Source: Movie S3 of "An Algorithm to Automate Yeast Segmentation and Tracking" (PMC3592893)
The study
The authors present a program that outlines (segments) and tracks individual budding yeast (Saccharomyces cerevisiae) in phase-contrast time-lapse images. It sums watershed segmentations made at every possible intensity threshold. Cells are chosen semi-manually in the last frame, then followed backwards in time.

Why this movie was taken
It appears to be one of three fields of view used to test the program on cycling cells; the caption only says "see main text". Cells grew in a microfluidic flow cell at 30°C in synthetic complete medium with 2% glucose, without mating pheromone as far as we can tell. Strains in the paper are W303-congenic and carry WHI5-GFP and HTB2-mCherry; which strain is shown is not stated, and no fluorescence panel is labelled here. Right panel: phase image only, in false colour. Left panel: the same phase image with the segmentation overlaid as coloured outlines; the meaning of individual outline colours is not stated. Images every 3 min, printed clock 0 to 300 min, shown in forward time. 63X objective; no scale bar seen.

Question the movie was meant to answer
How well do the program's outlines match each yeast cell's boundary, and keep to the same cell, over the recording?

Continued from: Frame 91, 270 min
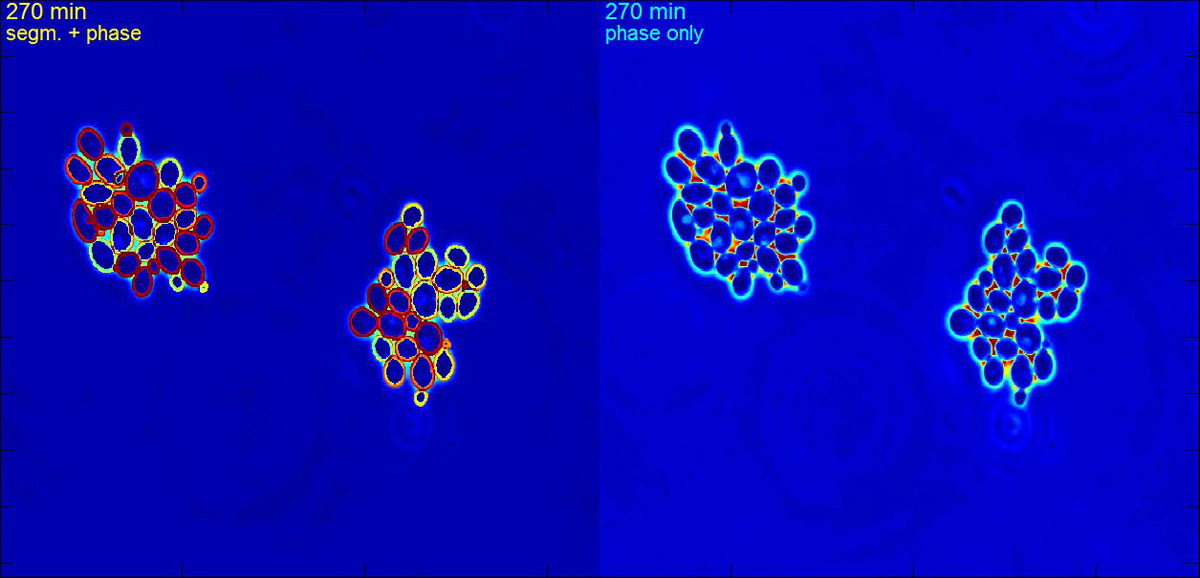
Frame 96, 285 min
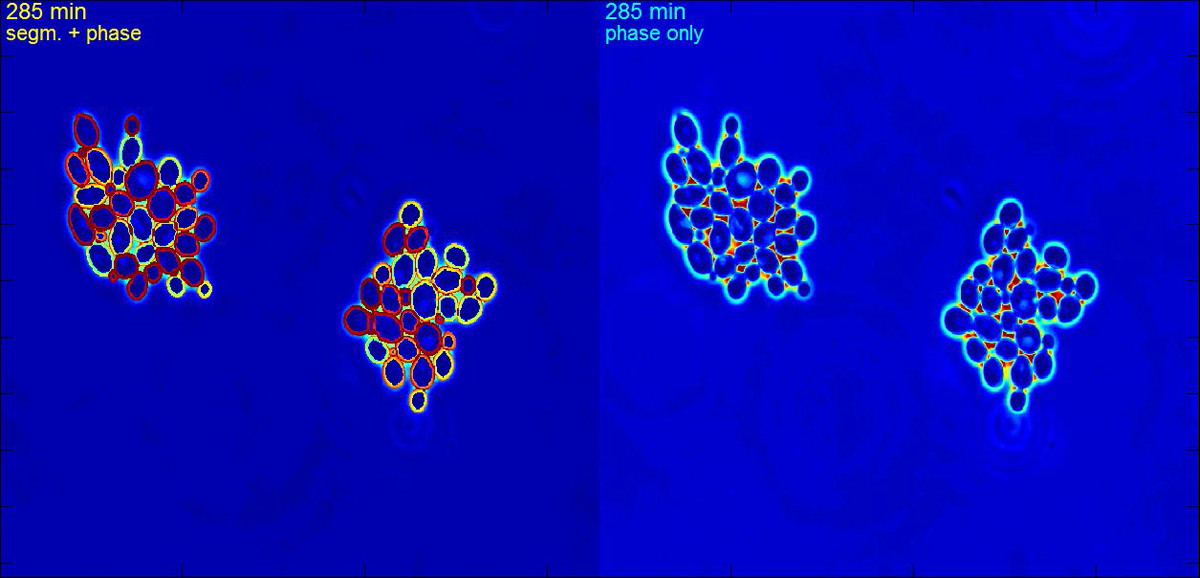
The colony goes on budding, and young buds deep inside the clusters are now wedging older cells apart. In the trio's cluster, the doubtful upper-interior outline becomes a distinct round body by 285 minutes, confirming a bud, while a smaller one is outlined just below it from about 276-279. The neighbouring upper-left cell moves outward, most clearly between 273 and 276 minutes. Such a quick shift suggests that a contact gave way, perhaps as a septum was digested, under pressure from growth behind it.

In the pair's cluster, the small body among the right-flank cells enlarges and the outermost cell is displaced outward. New small outlines appear beside the original upper cell from about 273 and in two lower junctions from 279-282. The earlier lower-right speck and the lowest cell's bud also swell, as expected if secretion remains bud-directed. From about 279 a faint nub grows beside the pair's top cells without any outline, so the tracking is missing it.

Another bud appears at the trio cluster's lower-left edge, outlined from about 276 and plain in phase by 282-285. The ring over the flank cell's vacuole closes up and is nearly gone by 285 without leaving a body, so it was probably a false outline. A tiny body at the upper-left cell's base is small but distinct in phase by 285; a narrow strip beside the pair's leftmost cell could still be halo.

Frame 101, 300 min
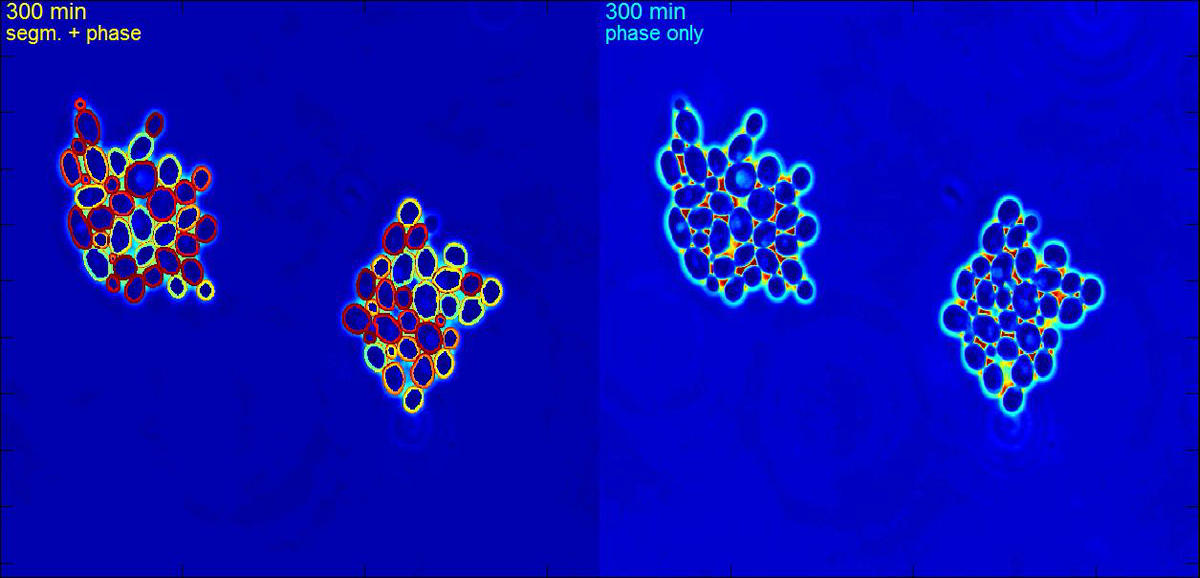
The colony ends still budding, with more cells apparently past Start and interior buds still levering older cells outward. In the trio's cluster, the upper-left cell grows a nub at its free pole, visible in phase by 288 minutes but outlined only at 300. The doubtful body at its base rounds up as a bud. The large upper-interior bud keeps swelling, and the elongated cell beside it tilts away with its own bud, probably pushed.

In the pair's cluster, the doubtful strip beside the leftmost cell now resolves into a small body, favouring a bud over halo, and several tiny interior bodies enlarge.

Outlines number about sixty-eight, up from eight bodies at the start, giving a doubling time between 90 and 100 minutes. That exceeds the roughly 70-minute mother cycles, as expected if daughters need longer G1. Tracking mostly holds, but the nub beside the pair's top cells has swollen into a round bud with its own halo and still has no outline. It is attached to the body first seen at 204 minutes, and its steady growth makes it a real bud missed or left unselected in this final frame.

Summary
Budding yeast multiply by directing secretion into a bud. From other work, Cln-Cdk1 activity inactivates Whi5 at Start, Cdc42 marks the bud site, and mitotic exit resets the cycle. This phase movie shows only the outcome: buds appear, swell and bud in turn.

Five cells and three young buds at 0 min became five budded cells by 39. The first starters apparently rebudded at about 66-78 min, and the pair's first daughters budded at about 81-93. Later cycles drifted out of phase. New buds came mainly from the pair's cluster at 210-222 min and from the trio's at 228-246, but the total rose steadily. Four of the five founders changed modestly while buds enlarged, as bud-directed secretion predicts; the trio's smallest cell instead roughly doubled its outlined area after 198 min. Growing buds pushed older cells outward, and some cells pivoted.

Counting attached buds, bodies rose from 8 to 18 at 117 min, about 36 at 207, 45 at 237 and 68 at 300. This doubling time of 90-100 min exceeds the roughly 70-minute mother cycles, as expected if daughters need longer G1. Parentage inside clusters often stayed ambiguous.

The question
The movie answers this partly. Outlines match visible cell boundaries well on exposed cells (0, 117 min) and keep touching cells separate in crowded clusters (207, 252). They follow cells through displacement, including the quick shift at 273-276, and the original cells keep broadly consistent outline colours. That suggests stable identity, but the colour code is unstated.

The weak points are small or interior buds. A nub visible by 288 min was outlined only at 300. A bud beside the pair's top cells grew from about 279 min and was never outlined. A ring outlined over a cell's vacuole at 270-282 left no cell behind. Several other doubtful outlines later proved to be buds. In a sister field (Movie S1) some whole cells also lack outlines, so not every cell was selected. Without manual tracing, lineage or fluorescence, neither error rates nor identity swaps can be measured.

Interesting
1. The pair's first daughters apparently budded only about 15 min after their mothers rebudded, although daughters normally need a larger size for Start (PMC2756959). They may have been born large enough to shorten G1: they had about three quarters of their mothers' outlined area at 78 min. Confidence is low to moderate because parentage is uncertain. Whi5-GFP exit timing, birth size and a Myo1 bud-neck marker would test it.

2. Some cells pivot abruptly (60-66, 225-231 and 273-276 min). Septum digestion may release a joint loaded by neighbouring growth. The movements are clear, but the cause is a guess; flow or a slipping contact could also act. Ace2 targets hydrolyse the primary septum (PMC6181423), so if digestion is responsible, deleting *ACE2* or *CTS1* (chitinase) should reduce such swings, and septum staining would show whether joints had opened.

3. The trio's smallest founder kept its size for about 190 min, then roughly doubled its outlined area by 300, while the four larger founders grew by a few per cent to about 30%. A long growth phase is one explanation; easing pressure or a tilt in the crowd could also enlarge its outline. Confidence in the change is good, in the cause low. A volume measurement in three dimensions with Whi5-GFP and a bud-neck marker would separate these.

